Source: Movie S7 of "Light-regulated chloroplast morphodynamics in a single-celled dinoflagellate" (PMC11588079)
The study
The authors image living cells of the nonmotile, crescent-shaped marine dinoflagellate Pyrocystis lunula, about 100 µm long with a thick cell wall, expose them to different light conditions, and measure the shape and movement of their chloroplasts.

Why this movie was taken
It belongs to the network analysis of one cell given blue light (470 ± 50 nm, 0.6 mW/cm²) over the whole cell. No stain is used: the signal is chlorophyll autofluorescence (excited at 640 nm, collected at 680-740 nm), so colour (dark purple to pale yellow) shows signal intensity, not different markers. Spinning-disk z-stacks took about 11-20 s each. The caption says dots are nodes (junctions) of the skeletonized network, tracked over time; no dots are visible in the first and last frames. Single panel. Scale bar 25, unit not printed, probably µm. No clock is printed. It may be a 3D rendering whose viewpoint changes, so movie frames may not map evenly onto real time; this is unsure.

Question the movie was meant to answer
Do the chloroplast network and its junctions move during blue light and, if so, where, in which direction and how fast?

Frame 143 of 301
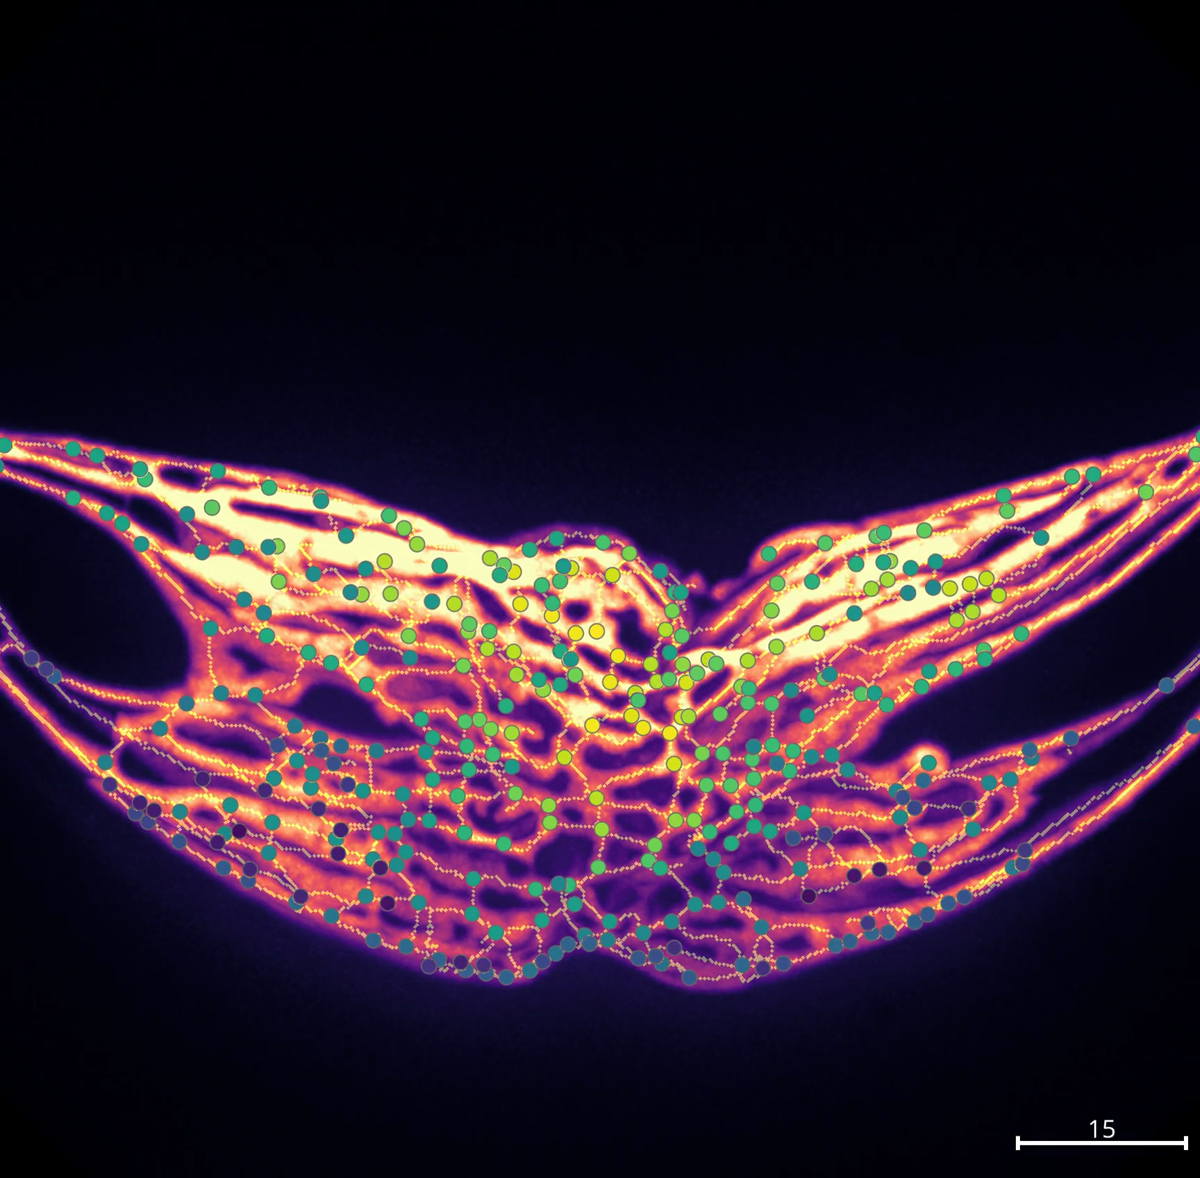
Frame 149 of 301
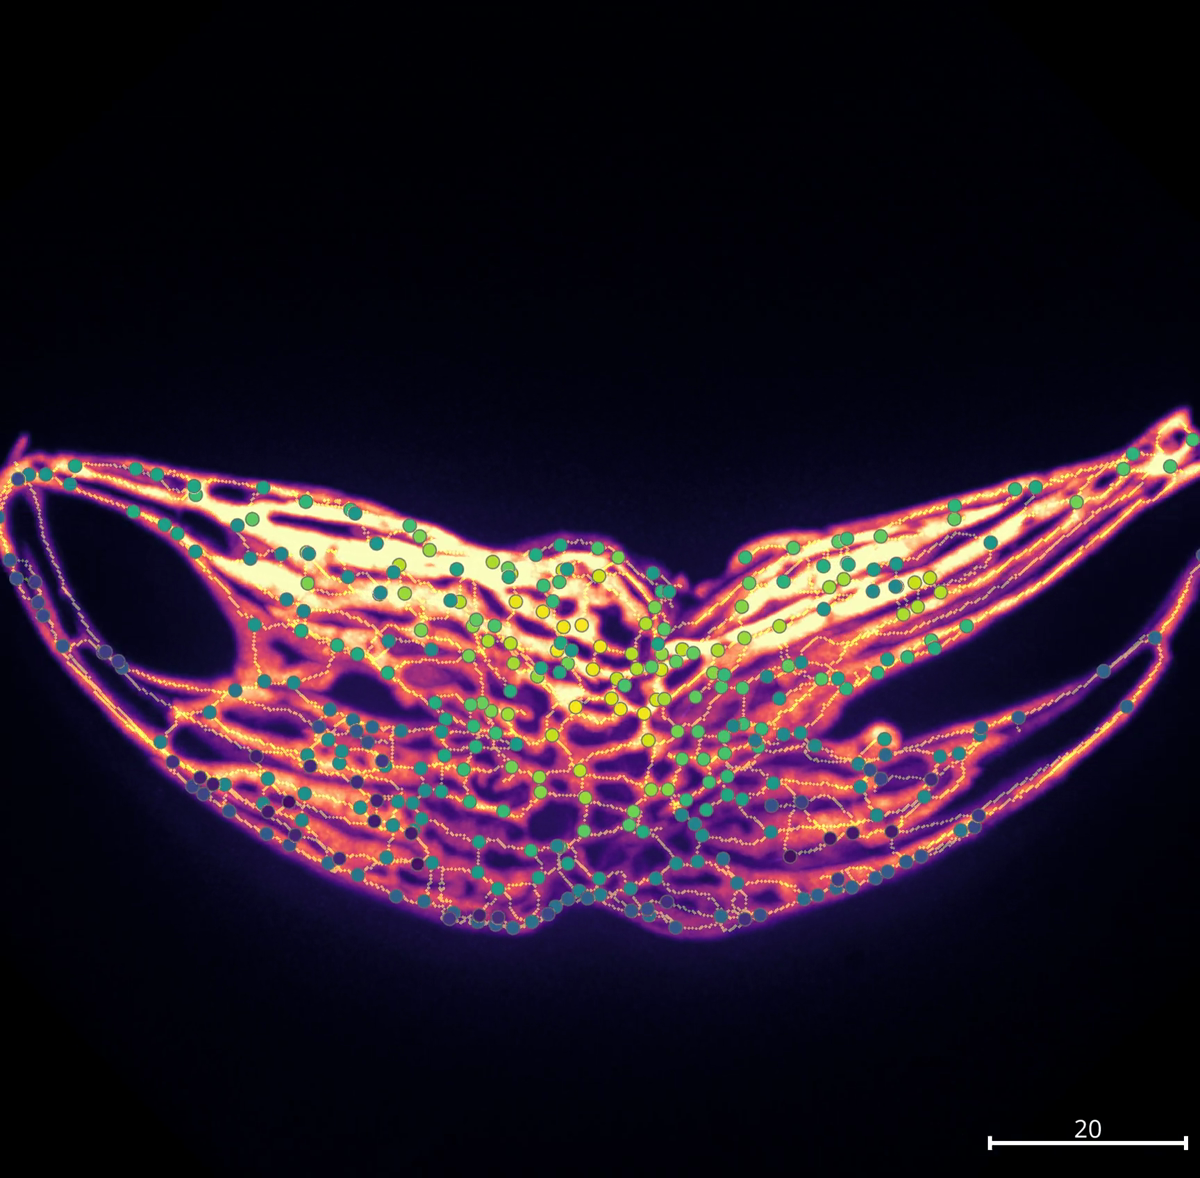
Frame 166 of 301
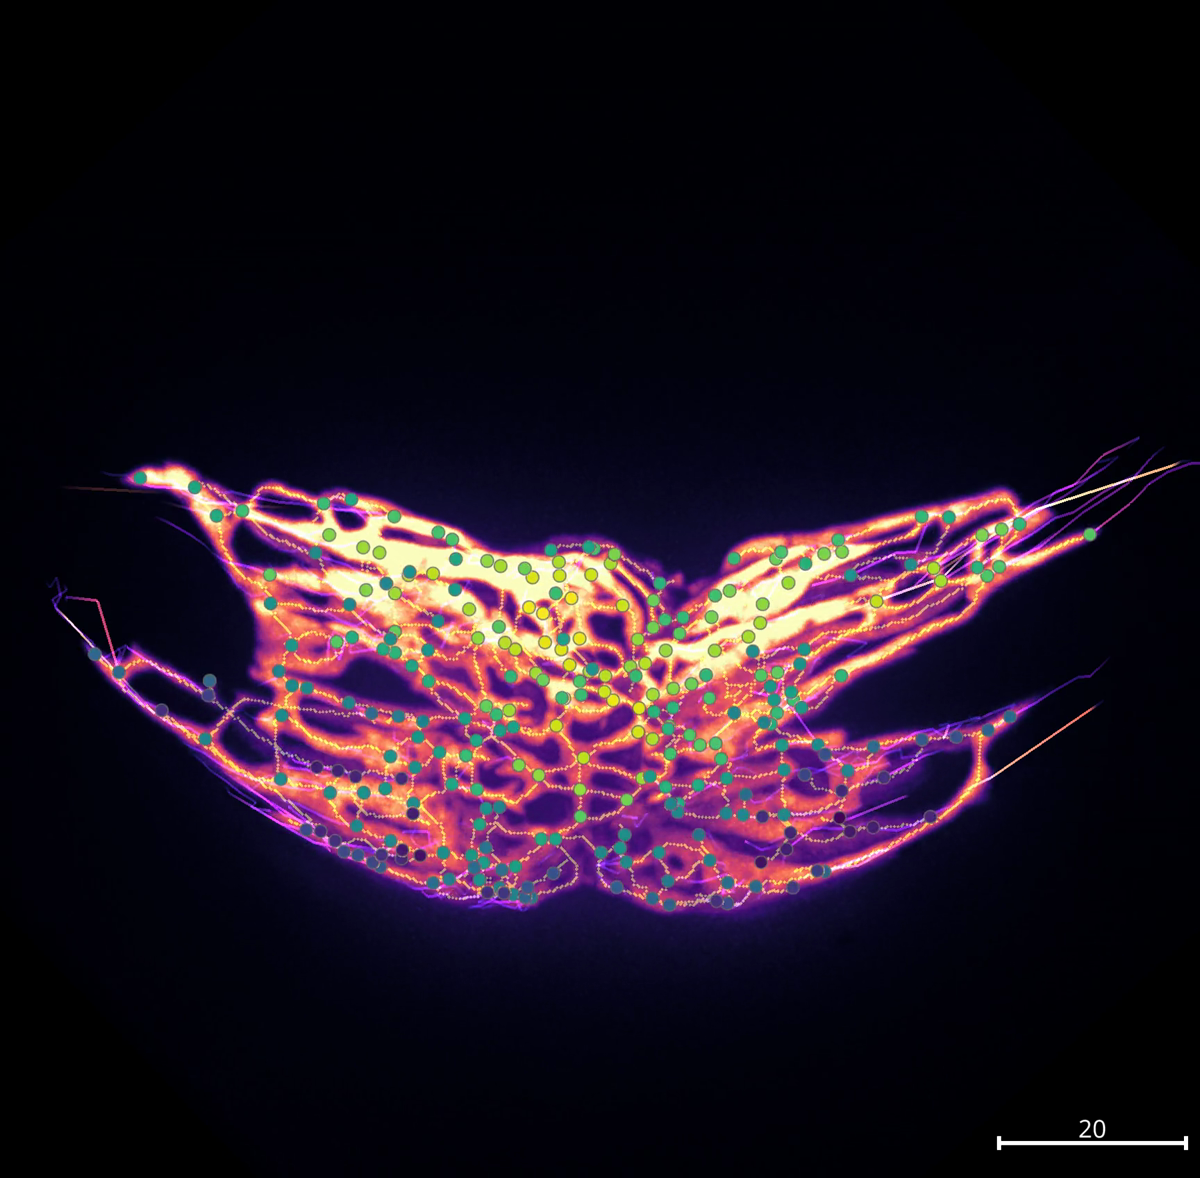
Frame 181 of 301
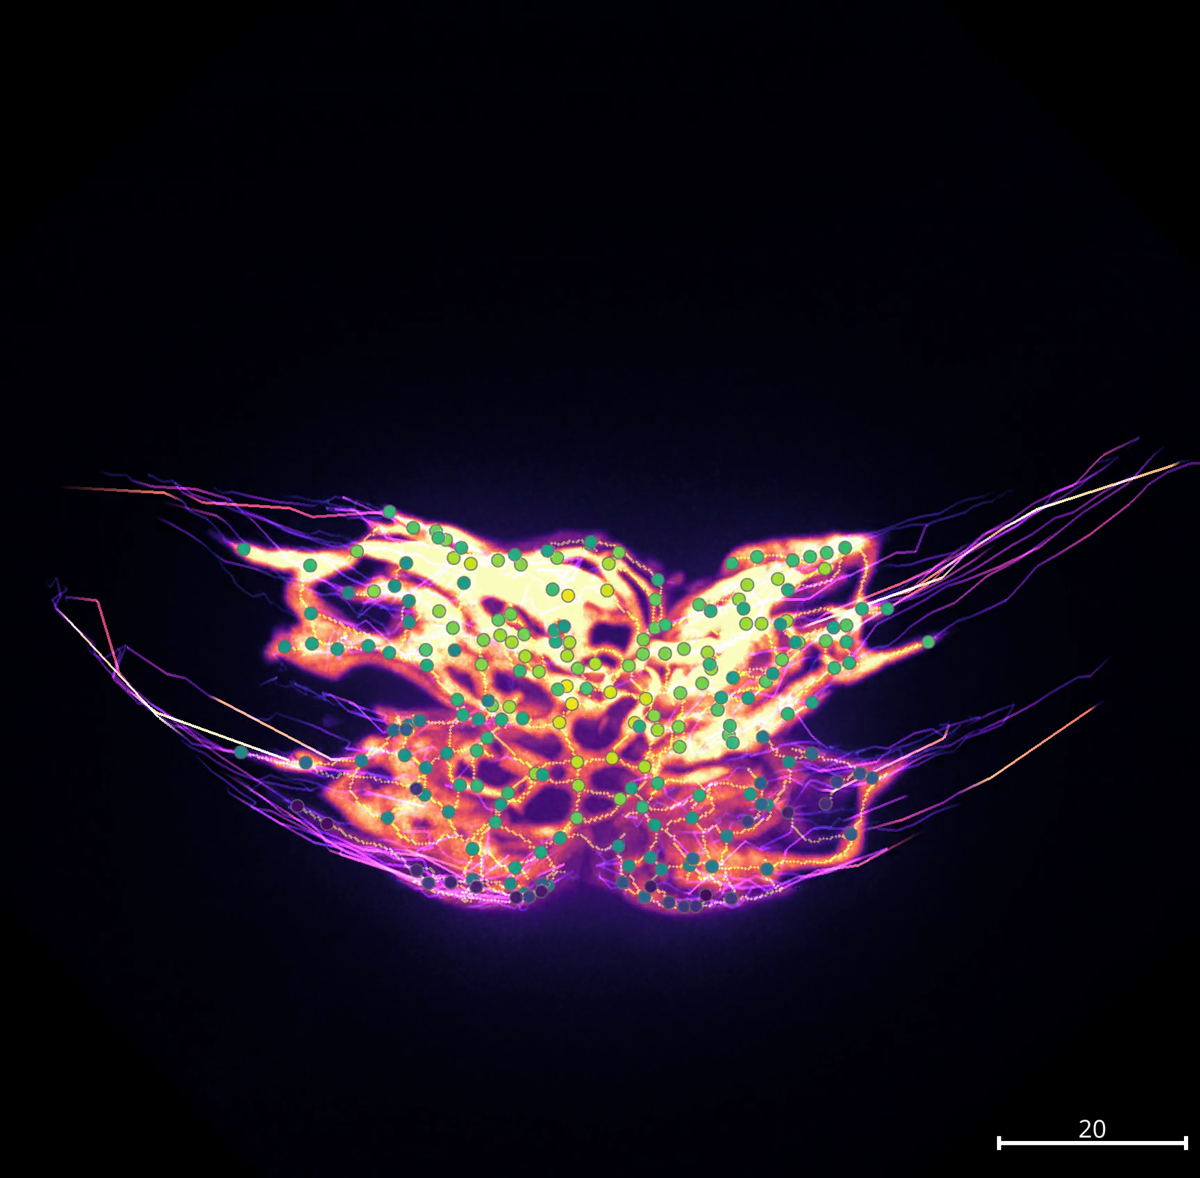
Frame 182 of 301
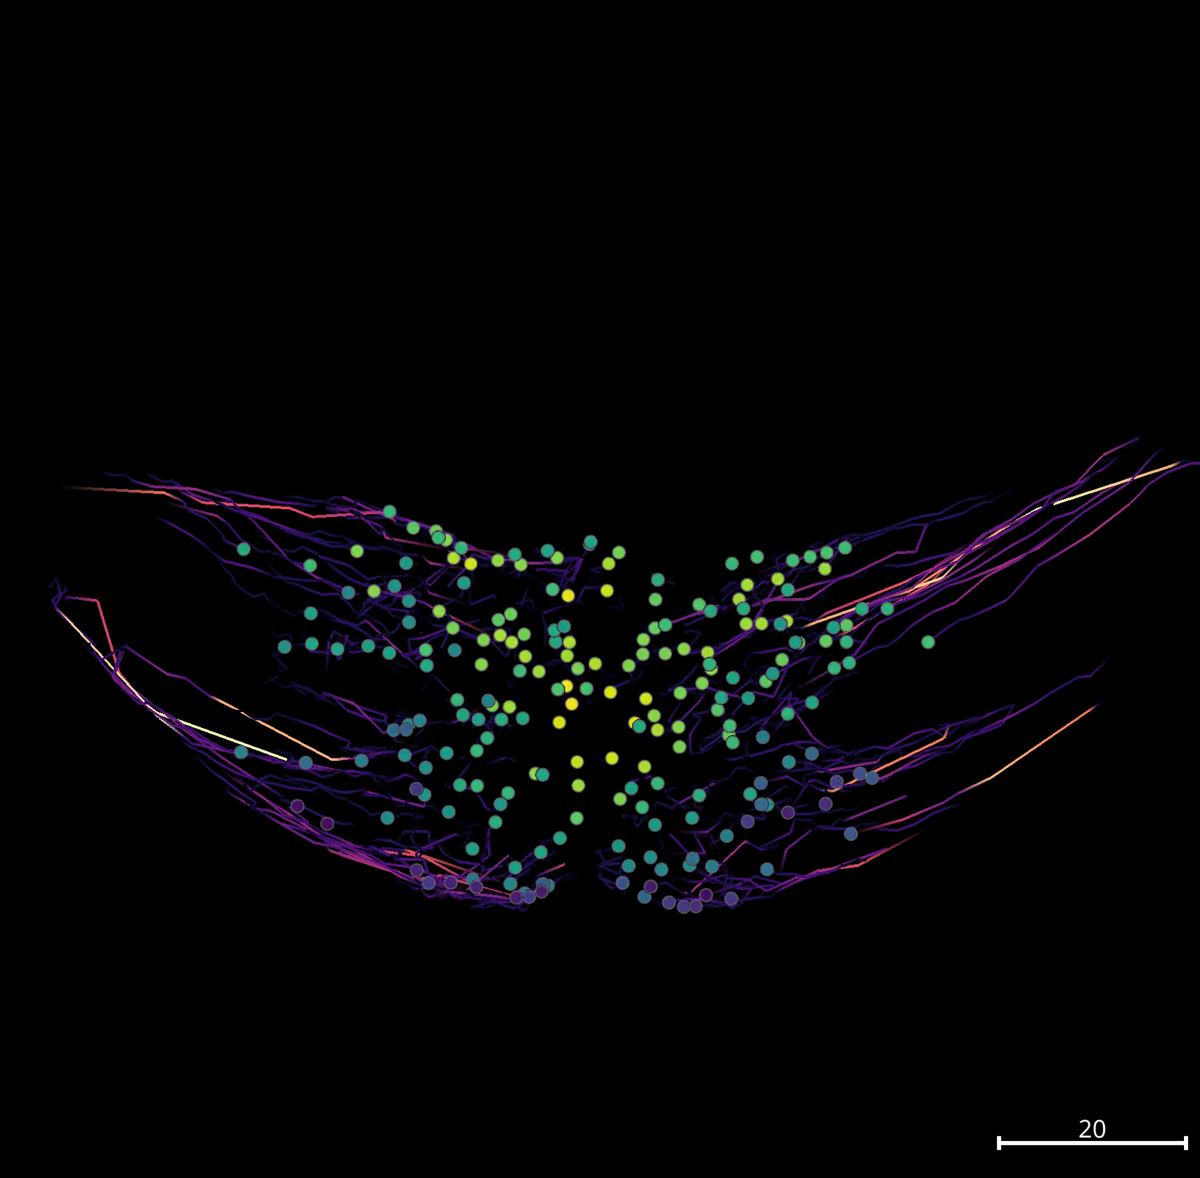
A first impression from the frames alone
Horn loop parts early and its two sides retract separately. Seen: the loop is closed at frames 149 and 155 and open at frame 163. Its concave-side and convex-side strands then withdraw as independent tips. The reverse playback re-closes it between frames 296 and 301. The bridge thins and opens after only a few units of shortening. Inference: this is either tension rupture at a weak point or active plastid scission, a fast change in network topology. If it is scission, cutting loops could be needed to clear plastid past a vacuole that a closed loop would snag.

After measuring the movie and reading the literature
Chloroplast loop breaks open as it retracts
In one algal cell pulling its net-like chloroplast inward under blue light, the visible chlorophyll strand closing a loop at one tip parts within about 11-22 seconds and its two ends retract separately; what breaks it, and whether an invisible membrane still joins the ends, is untested.

This is one loop in one cell, with a clear repeat in 0 of 4 other recordings. The tests that would establish true severance (an envelope or stroma label, 3D stacks, faster imaging, repeat light cycles) cannot be run on these movies.

The chloroplast of Pyrocystis lunula is a net that withdraws to the cell centre in strong light. At the left horn of this cell it forms a closed loop around a dark, vacuole-like space. The first reader saw the loop open early and its sides retract independently. That is correct. In Movie S7 it is closed to frame 159, held by one faint strand at 160 and open at 161-162. Near-duplicate frames make this a single z-stack step.

Movie S4 is the same recording without overlays and with a clock. Signal at the bridge falls from about 219-326 to 156-223, then 27-35, against a background of 21-25, over consecutive 10.8 s stacks at about 1.1 minutes. The gap is 7.6 um when first seen and 42.4 um seven stacks later. Later a bulb on a retracting arm separates at about S4 frames 28-34 and stays isolated to the last frame. The apparent re-closing in S7 is contraction played backwards and says nothing about fusion.

The cause is inferred, not seen. Passive parting of a strand stretched between two withdrawing arms is most economical, at about 50%. Two measurements do not favour it: there was no distinct recoil, and the break was not at the dimmest point of the strand beforehand. The first open stack is also slightly above background, and a clear envelope tether cannot be excluded. Active scission has no direct support. The idea that loops must be cut to pass the vacuole is weakened, because closed loops shrink intact in S5 and S9. S6 and S10 show parting ends that may only have overlapped or touched.

Fig. 2A prints the open loop without comment. The paper argues from genus before and after contraction in another cell that nodes stay permanently connected without rewiring. That measure spans about 100 loops and sets aside the contraction period, so one lost loop would not show. Its segmentation drops small components. The observation is therefore a possible exception in one cell, not a refutation. Breakage of pulled ER tubules (PMC6876568) and stromule-mediated plastid fission (PMC11376375) are known. What is left as new is this case in a light-retracting dinoflagellate plastid.

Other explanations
(1) A chlorophyll-free envelope or stroma tether still joins the ends, or chlorophyll simply withdrew from it: about 30%. For: only chlorophyll is imaged, and the first open stack is slightly above background. Against: ends separate to 42 um and the gap reaches about background, but a non-fluorescent tether cannot be excluded. It would keep the paper's permanent-connection claim intact. (2) Active, regulated scission: about 10%. For: break away from the dimmest prior point. Against: no marker and no repeat at a fixed site. The proposed need, cutting loops to clear the vacuole, is weakened because closed loops shrink intact in S5 (2.1-6.5 min) and S9 (2.2-4.4 min). (3) Overlap of two separate strands in projection: about 8% for this cell, since one strand runs round the tip, dims, then parts, but no 3D data were seen. In S6 it is a serious possibility: on re-expansion the lower strand crosses the upper one and passes beyond it. (4) Rendering, focus or bleaching artefact: about 2%; the unannotated S4 and Fig. 2A show the same opening, and mean image signal is steady at 66.8-69.6.

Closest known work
Nearest: PMC11588079 (source, opened): the same opening is visible in Fig. 2A but not described, and its topology claim points the other way. PMC6876568 (opened, passages): ER tubules undergo fission; reticulon-bearing nanotubes constrict and break when pulled. Same: elongating organelle branches breaking. Different: ER, identified protein, force measured. PMC11376375 (opened, passages): stromule-mediated fission of Arabidopsis amyloplasts, and a mention of budding and fragmentation of plastids or stromules in a tomato mutant. Same: thin plastid parts separating. Different: FtsZ rings, starch plastids, development. PMC10726010 and PMC5995270: listings only, not opened. Left as new: one described case of a chlorophyll loop opening, and one piece left behind, during light-driven retraction of a reticulate dinoflagellate plastid. Six searches found no report of it, limited to open PubMed Central titles and abstracts.

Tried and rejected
Reverse playback as evidence of re-fusion: rejected, S7 frames 272-301 run the contraction backwards. S6 re-expansion as a test of re-fusion: strands cross rather than clearly rejoin. Elastic recoil: no single-step jump. Failure at the pre-existing dimmest point: dropped, the minimum lay at px 116-129 and the gap opened at px 86-114. Loop cutting as a requirement for clearing the vacuole: weakened by S5 and S9. First kymograph script crashed on the scale bar, fixed in a check. Coloured lines after S7 frame 156 are node tracks, not tethers. S8 not opened.

